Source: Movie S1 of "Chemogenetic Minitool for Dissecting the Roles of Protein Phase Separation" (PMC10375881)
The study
The authors build a pair of small protein tags, CEL (the C-terminal domain of cereblon) and ZIF (zinc finger 2 of Ikaros), designed to bind each other when the drug lenalidomide is present, and use them to control protein interactions in living cells.

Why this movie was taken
It is a test of the tag pair. HEK293 cells express CEL-IFP2-SOScat (the catalytic domain of SOS, an activator of Ras, with a near-infrared fluorescent protein) and ZIF-RFP-CAAX (a red fluorescent protein with a CAAX motif, meant to place ZIF at the plasma membrane). 1 µM lenalidomide is added; the exact moment relative to the first frame is not stated. Two panels show the same cell: left, one channel in grey, most likely SOScat; right, the same grey image with a second channel in red, most likely ZIF-RFP-CAAX. The panels are not labelled. The printed clock runs from 0.0 to 60.0, apparently minutes, about 0.5 min per frame. No scale bar is visible in the frames.

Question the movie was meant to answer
Does the distribution of SOScat in the cell change after lenalidomide, and if so when and where, and does anything else about the cell change?

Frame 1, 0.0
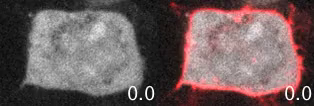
The parts of a Ras switch are held apart in this HEK293 cell. Ras sits on the inner face of the plasma membrane, and SOS activates it by prising out GDP so that GTP can bind. The catalytic domain alone, SOScat, lacks most of the regions that bring full-length SOS to the membrane, so in the cytosol it meets Ras rarely. Lenalidomide should act as a molecular glue, joining CEL on SOScat to ZIF on the membrane anchor. In other cells, a related Ras activator recruited with a chemical dimeriser raised protrusions and then activated ERK (PMC6220176), and another, recruited by light, made neutrophils spread within minutes (PMC10363612). The movie reports protein location and cell shape, not Ras activity.

At clock 0.0 the two partners are still largely separate. ZIF-RFP-CAAX, taking the red channel to be this anchor, lines the cell edge and its fine projections, with a few internal spots that are probably endomembranes carrying the lipidated protein. SOScat, probably the grey channel, fills the interior and shows no rim along that edge, as expected for a soluble protein. Its darker patches probably mark organelles that exclude it; the nucleus is not clearly delimited. The cell is compact, with fairly straight sides and thin processes at its corners, and has no broad lamellipodia.

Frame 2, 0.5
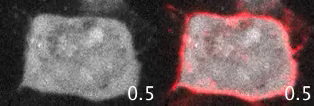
SOScat is still soluble half a minute on. It fills the cell interior about evenly and forms no rim where ZIF-RFP-CAAX marks the plasma membrane, so few, if any, CEL-ZIF bridges have formed. If lenalidomide is already in the dish, it must still cross the membrane, occupy CEL and let that complex meet ZIF. SOScat itself should diffuse across a cell this size within seconds to tens of seconds, so drug arrival and binding are more likely to set the delay. The drug may equally not have been added yet.

The membrane is active at its usual small scale: a thin, anchor-rich projection now stands out from one side, probably a filopodium or retraction fibre, and the anchor's internal spots have changed, through vesicle movement or a slight focus change. The cell body keeps its compact outline, with no lamellipodium; its small displacement carries the internal features along, so it is drift rather than migration.

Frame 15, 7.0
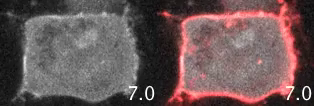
Lenalidomide is now bridging the two tags: SOScat is leaving the cytosol and collecting on the membrane that carries ZIF-RFP-CAAX. Its rim is absent through about 2.5, faint and patchy by 4 to 5, and clear by 7.0, while the interior dims. Depletion of the soluble pool would explain that dimming, though bleaching may add to it. Bleed-through is unlikely, because the anchor already lined the edge at 0.5 without any SOScat rim. A gradual build-up over minutes fits drug entry and binding setting the pace. Much SOScat remains cytosolic, so recruitment is incomplete.

One internal anchor-bearing spot, probably an endosome, also shows SOScat signal by about 4 to 5, suggesting that SOScat follows the anchor wherever it sits.

The plasma membrane has grown knobbly along one side since about 4, and small projections branch at a lower corner. This could be early Ras-driven actin remodelling, but the cell already made projections beforehand and has not clearly spread.

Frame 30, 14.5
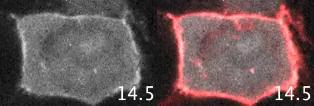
SOScat recruitment pauses and then resumes as the cell starts to change shape. From 7.0 to about 13 the interior hardly dims and a clear SOScat rim stays on about two-fifths of the edge. By 14.5 the rim covers more than half of it, strongest on the concave and upper sides and weak along the lower border, while much signal remains inside. The pause may be partly a change of plane. Two internal spots carry both SOScat and ZIF-RFP-CAAX, strengthening the idea that SOScat follows the anchor onto endosomes.

From about 9.5 the nucleus, probably, stands out as a large oval, with the cytoplasm about a fifth brighter and a brighter patch inside that may be a nucleolus. The interior level did not fall as this contrast appeared, so a small focus shift is the likelier cause.

On the knobbly side, short projections keep forming and withdrawing, including a thin one at 8.0; by 14.5 that edge is smoother and bulges low down. The opposite upper corner pushes outward from about 13, leaving a concave side, and the cell's outline grows by a few per cent. This may be early Ras-driven protrusion, following recruitment by several minutes, but it is modest and spontaneous movement remains possible.

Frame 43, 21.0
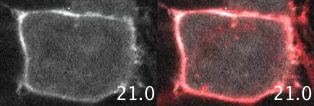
Lenalidomide is now moving much of the SOScat pool onto the plasma membrane. From 14.5 to 21.0 the interior loses almost half its signal, while the SOScat rim brightens by under a tenth and closes: it stands out on about nine-tenths of the edge by 17.5 and nearly all by 20. Bleaching alone cannot brighten a rim, so this is stronger evidence for redistribution than the dimming seen by 7.0. The rim gains less than the interior loses; probably much SOScat joins membrane above and below this plane. The rim is strongest along the concave side and the border with a neighbouring cell, where two apposed membranes could add signal.

The nuclear oval and its bright patch fade too, dimming alongside the cytoplasm, so nuclear SOScat may also be draining, unless the plane has shifted. SOScat also appears on anchor-bearing internal spots, one central and brightest at 20.5 before vanishing at 21.0, another beneath the upper border.

The knobbly side remodels more strongly. Its upper corner fills outward while the edge below draws in slightly, and by 20 to 21 it breaks into beaded, anchor-rich projections. Strands just beyond carry the anchor with little SOScat, so some may belong to a neighbour. Ras-driven actin remodelling is plausible, but the outline grows little further.

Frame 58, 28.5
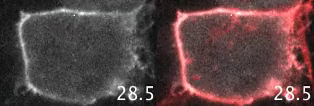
Recruitment of SOScat now completes and levels off, while the side facing the anchor-rich strands remodels harder. The interior dims until about 24 to 25 and then stays nearly flat. The SOScat rim peaks at about 22 to 25 and slips back by about a tenth by 28.5 without any rise inside, so spreading or tilting of the membrane, or a focus shift, explains this better than release.

On the knobbly side, beads carrying both proteins thicken into knobs and small loops by 23.5 to 26. By 27 to 28.5 they give way to a broad, hazy band, with the upper corner reaching outward and a wide SOScat- and anchor-rich patch at the lower corner. This looks like folded or flattening membrane, such as ruffles or a thin lamella, and fits Ras-driven actin assembly, though a tilted edge or focus shift could also broaden it. At the lower end of the concave side, a compact knob rich in both proteins appears at 23 to 24 and disperses within about two minutes.

Just inside the concave side, a ring-like, anchor-rich cluster with faint SOScat appears by 23.5 and is lost by about 27. It may be endosomes or a macropinosome, but its uptake was not seen. The central spot carrying both proteins is visible again from 24, close to where it vanished.

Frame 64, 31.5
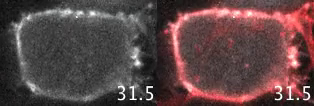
SOScat recruitment holds steady while the membrane beneath it keeps remodelling. The interior and overall SOScat rim change little from 28.5 to 31.5, so the larger events are now in membrane shape.

On the knobbly side, the loop around a dark gap closes by about 30, and its membrane gathers into a compact cluster that brightens in both SOScat and ZIF-RFP-CAAX by 31 to 31.5. Folded or ruffled membrane would concentrate both proteins this way, though SOScat clustering could add. The broad patch at the lower corner meanwhile breaks up into a diffuse band, so these structures turn over within minutes, as ruffles do.

Remodelling is also spreading: the upper border, nearly smooth at 28.5, is beaded by 31.5, and the formerly concave side moves slightly outward as its sharp upper corner rounds and grows short projections. Ras-driven actin assembly is plausible, but overall spreading remains slight: the outline is about a tenth larger than at 0.0 and has hardly grown since 15.

The internal spot carrying both proteins, clearest at 30.0, sits where one was seen from 24 to 28, so it is probably the same endosome passing through the focal plane rather than a new one.

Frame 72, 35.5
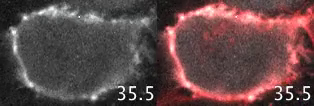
The recruited SOScat now rides on a plasma membrane that is ruffling along more of its length, while its share between cytosol and membrane stays about constant. On the knobbly side, the compact cluster of 31.5 disperses by 33.0 as the edge below it fills out, breaks into short fingers by 34.0, then draws back at the lower corner by 35.0, leaving a branched tuft midway. Both proteins disperse together, which favours transiently folded membrane over a stable SOScat cluster.

Along the upper border, separate beads merge from about 33 into a thick, irregular band that bulges outward at one end while the other dips. The formerly concave side pushes its upper part outward. Gain there and loss at the lower corner suggest reshaping more than net spreading. Sustained Ras signalling to actin could drive this, but Ras activity is unmeasured.

The internal spot carrying both proteins brightens at 32.0 and is lost by about 35. Anchor-bearing patches beneath the upper border show little SOScat, so its enrichment on internal membranes is not uniform.

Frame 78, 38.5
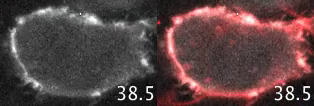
SOScat stays largely membrane-bound, with no clear further shift from the cytosol, while the cell pushes out on its knobbly side and draws in along part of the upper border. The tuft of 35.5 loosens into a hazy loop by 36.5. The edge below it then fills outward with beaded fingers at 37.0, curls into a loop at 37.5 and gathers into a compact cluster at 38.0 to 38.5, bright in both proteins. This repeats the loop-to-cluster sequence of 30 to 31.5, which favours recurrent ruffling or folding, probably actin-driven, over a lasting SOScat assembly.

The thick upper band thins at one end and concentrates into a bright patch midway, beyond which the border dips. With the opposite side nearly stationary, the cell becomes slightly longer and waisted: outward growth balanced partly by retraction.

The formerly concave side is now smoothly rounded, with short projections at its lower corner. Anchor-bearing spots appear just inside it from 37.0, most with little SOScat; they may be endosomes or inward folds.

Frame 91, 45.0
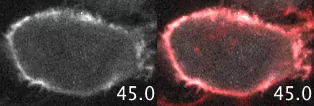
SOScat stays on the plasma membrane at a steady level while the membrane keeps reorganising. The interior barely changes, so there is no sign of SOScat being released or of a second wave of recruitment.

On the knobbly side, the compact cluster lasts until about 40.5, then opens into a beaded band by 42.0. Fingers and loops reach beyond it by 44.0, and by 45.0 a thick band remains with beads lying outside. The bright upper patch persists to 42.0, then spreads into a fuzzy, finely projecting border. Both proteins disperse together, again favouring folded membrane over stable SOScat assemblies.

The cell loses its waist as the upper border straightens into a slope, and in this plane it now contracts: its outline shrinks by about a twentieth between 38.5 and 43, undoing about half of the earlier gain. The formerly concave side's lower corner and the border beside the knobbly side's lower corner draw inward, outweighing protrusion at the upper corner. Ras-to-actin signalling could drive both, though rounding up would also shrink the section.

The internal spot carrying both proteins returns at 40.0, 42.0 and 44.0 at the site where it was seen at 30 to 34, probably one endosome moving in and out of focus; other anchor-bearing spots still show little SOScat.

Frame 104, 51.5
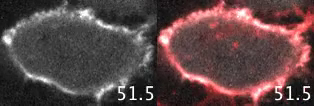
SOScat stays bound at the plasma membrane, with its interior level steady, while membrane folds keep forming and dispersing beneath it. The fuzzy upper border of 45.0 sharpens into separate projections by 49.5. By 50.5 one compact patch, bright in both proteins, stands midway, and the border beyond it becomes smooth and dips, so the waist lost by 45.0 returns. This recurrence supports cyclic protrusion and retraction rather than steady spreading.

On the knobbly side, a hazy skirt at the lower corner, probably thin lamella, breaks into beads and fingers, then draws back by 50.5, leaving a gap and an outlying strand. The lower border is also active: it carries beads and short projections at 48.5 to 50, one of which thickens while the rest smooth out by 51.5. On the opposite side, the upper corner gathers a compact knob by 51.5 while the lower corner keeps drawing inward. Ras-driven actin remodelling remains plausible but untested.

The spot carrying both proteins, at its usual site at 47.0, is faint at 48.0 and absent at 49.5, probably one endosome moving out of focus; the persistent central anchor spot still shows little SOScat.

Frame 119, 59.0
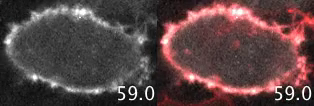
SOScat remains held at the plasma membrane, with no visible release into the cytosol, while remodelling returns to borders that were smooth at 51.5. Its interior level is steady from 51.5 to 59.0, consistent with CEL-ZIF binding having reached a plateau. From about 52 the SOScat rim is roughly a tenth brighter than at 45 to 51.5 with no matching loss inside, so thicker or more folded membrane, or focus, is likelier than fresh recruitment.

The lower border, smooth at 51.5 apart from one thick projection, absorbs that projection by about 55. It then roughens again, sending out short projections from 55.5 and thin, branched ones at 58.0 that have mostly withdrawn by 59.0. The opposite side's compact knob disperses into a beaded rim, and the cell rounds into a fuller oval as the waist fades. On the knobbly side, a finger encloses a gap at 56.5; by 59.0 a compact cluster marks the upper corner and a chain of beads the lower. Sustained Ras-to-actin signalling could explain this activity, but the outline does not grow and Ras activity is unmeasured.

The spot carrying both proteins reappears from 52.0 and is seen on and off to 58.0 near the site it has held since 24, probably one slow-moving endosome; the central anchor spot still shows little SOScat.

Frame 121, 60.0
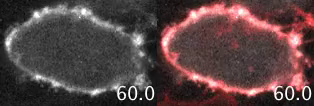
SOScat ends the hour still held on the plasma membrane, with its interior level and rim unchanged since 59.0, while the membrane keeps folding within half-minutes. On the knobbly side, the chain of beads spreads into a lacy band along the edge by 59.5. By 60.0 most of it is gone, leaving a compact patch at the lower corner and a few outlying fragments. The upper corner cluster tightens and brightens in both proteins, again as expected of gathered membrane.

At the opposite end, a lone anchor-bearing spot at 59.0 is replaced by an irregular structure carrying both proteins against the rim, perhaps an endosome reaching the membrane or an inward fold.

Over the movie, SOScat moved from cytosol to membrane between about 4 and 25 minutes, with a pause from 7 to 13, and the interior then stayed flat for 35 minutes. Stronger remodelling followed. The cell's outline grew by about a tenth by 15 to 20 and gave back about half after 38. That order fits recruited SOScat activating Ras, but proving it needs a Ras readout in this cell and a drug control without SOScat.

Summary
Lenalidomide bridges CEL on SOScat to ZIF on the membrane anchor, bringing a Ras activator to the membrane where Ras sits. At 0.0 SOScat is soluble and fills the cell, while ZIF-RFP-CAAX already lines the plasma membrane. SOScat first forms a faint, patchy rim at about 4 to 5 minutes. Recruitment comes in two steps: the interior loses about a third of its signal by 7, pauses to about 13, then falls steeply until 24 to 25. The rim covers about two-fifths of the edge at 7, nine-tenths by 17.5 and nearly all by 20. By then the interior has lost about 70% of its signal, and SOScat stays at the membrane until 60.0 with no visible release.

The membrane changes more gradually. Projections were present from the start, but remodelling strengthens after about 20 and spreads from one side to the upper border by 31.5, and to the lower border at 48.5 to 50 and again at 58. The boxy cell becomes an elongated oval with a beaded edge. Its outline grows by about a tenth by 15 to 20 and gives back about half after 38. Recruited SOScat probably activates Ras, which can signal to actin, but neither Ras nor actin activity was measured in this cell.

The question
SOScat does redistribute, from the interior to the plasma membrane marked by ZIF-RFP-CAAX, and the movie answers this clearly for this one cell, if the channels are assigned correctly. The 0.0 frame shows no SOScat rim, 14.5 shows a partial one over a still-bright interior, and 31.5 to 60.0 show a strong rim around a dim interior. Bleaching is probably a minor part of the dimming, because the interior then stays flat for 35 minutes; focus changes may shape the pause.

The timing is only partly answered, because the moment of drug addition is unknown. The cell also changes shape and its edge becomes more active (31.5, 45.0, 60.0). A recruited Ras activator has raised protrusions in other cells (PMC6220176), and in the study's companion movies ERK-reporter droplets appear by 3 min with lenalidomide but not in the DMSO and no-ZIF controls. Whether SOScat causes the shape change here is unresolved without an untreated cell and a drug-treated cell carrying inactive SOScat, imaged this closely.

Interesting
First, membrane loops gather into compact clusters rich in both proteins, at 30 to 31.5 and again at 37.5 to 38.5, then disperse. This suggests recurrent ruffling rather than stable SOScat assemblies. I am moderately sure of the recurrence, less of the cause. An actin reporter, a membrane dye, Rac or Arp2/3 inhibition and catalytically dead SOScat would test it.

Second, one deep internal spot carrying SOScat and anchor comes and goes at nearly the same site from 24 to 58, so it is probably one endosome crossing the focal plane. A second anchor spot nearer the cell centre carries about a fifth as much SOScat for its anchor signal. It may be a lysosome, where RFP outlasts degraded ZIF, or a compartment hiding ZIF. The difference is clear, but the identity is a guess. Rab5, Rab7, LAMP1 and Golgi markers would help.

Third, the nucleus suspected at 14.5 dims in step with the cytoplasm around it from 14.5 to 25. A nuclear SOScat pool may therefore leave quickly enough to join the membrane, with no sign of a slow nuclear reserve, or the focal plane may have moved off the nucleus. My confidence is low. A nuclear marker, a z-stack and nuclear-excluded SOScat would test this.

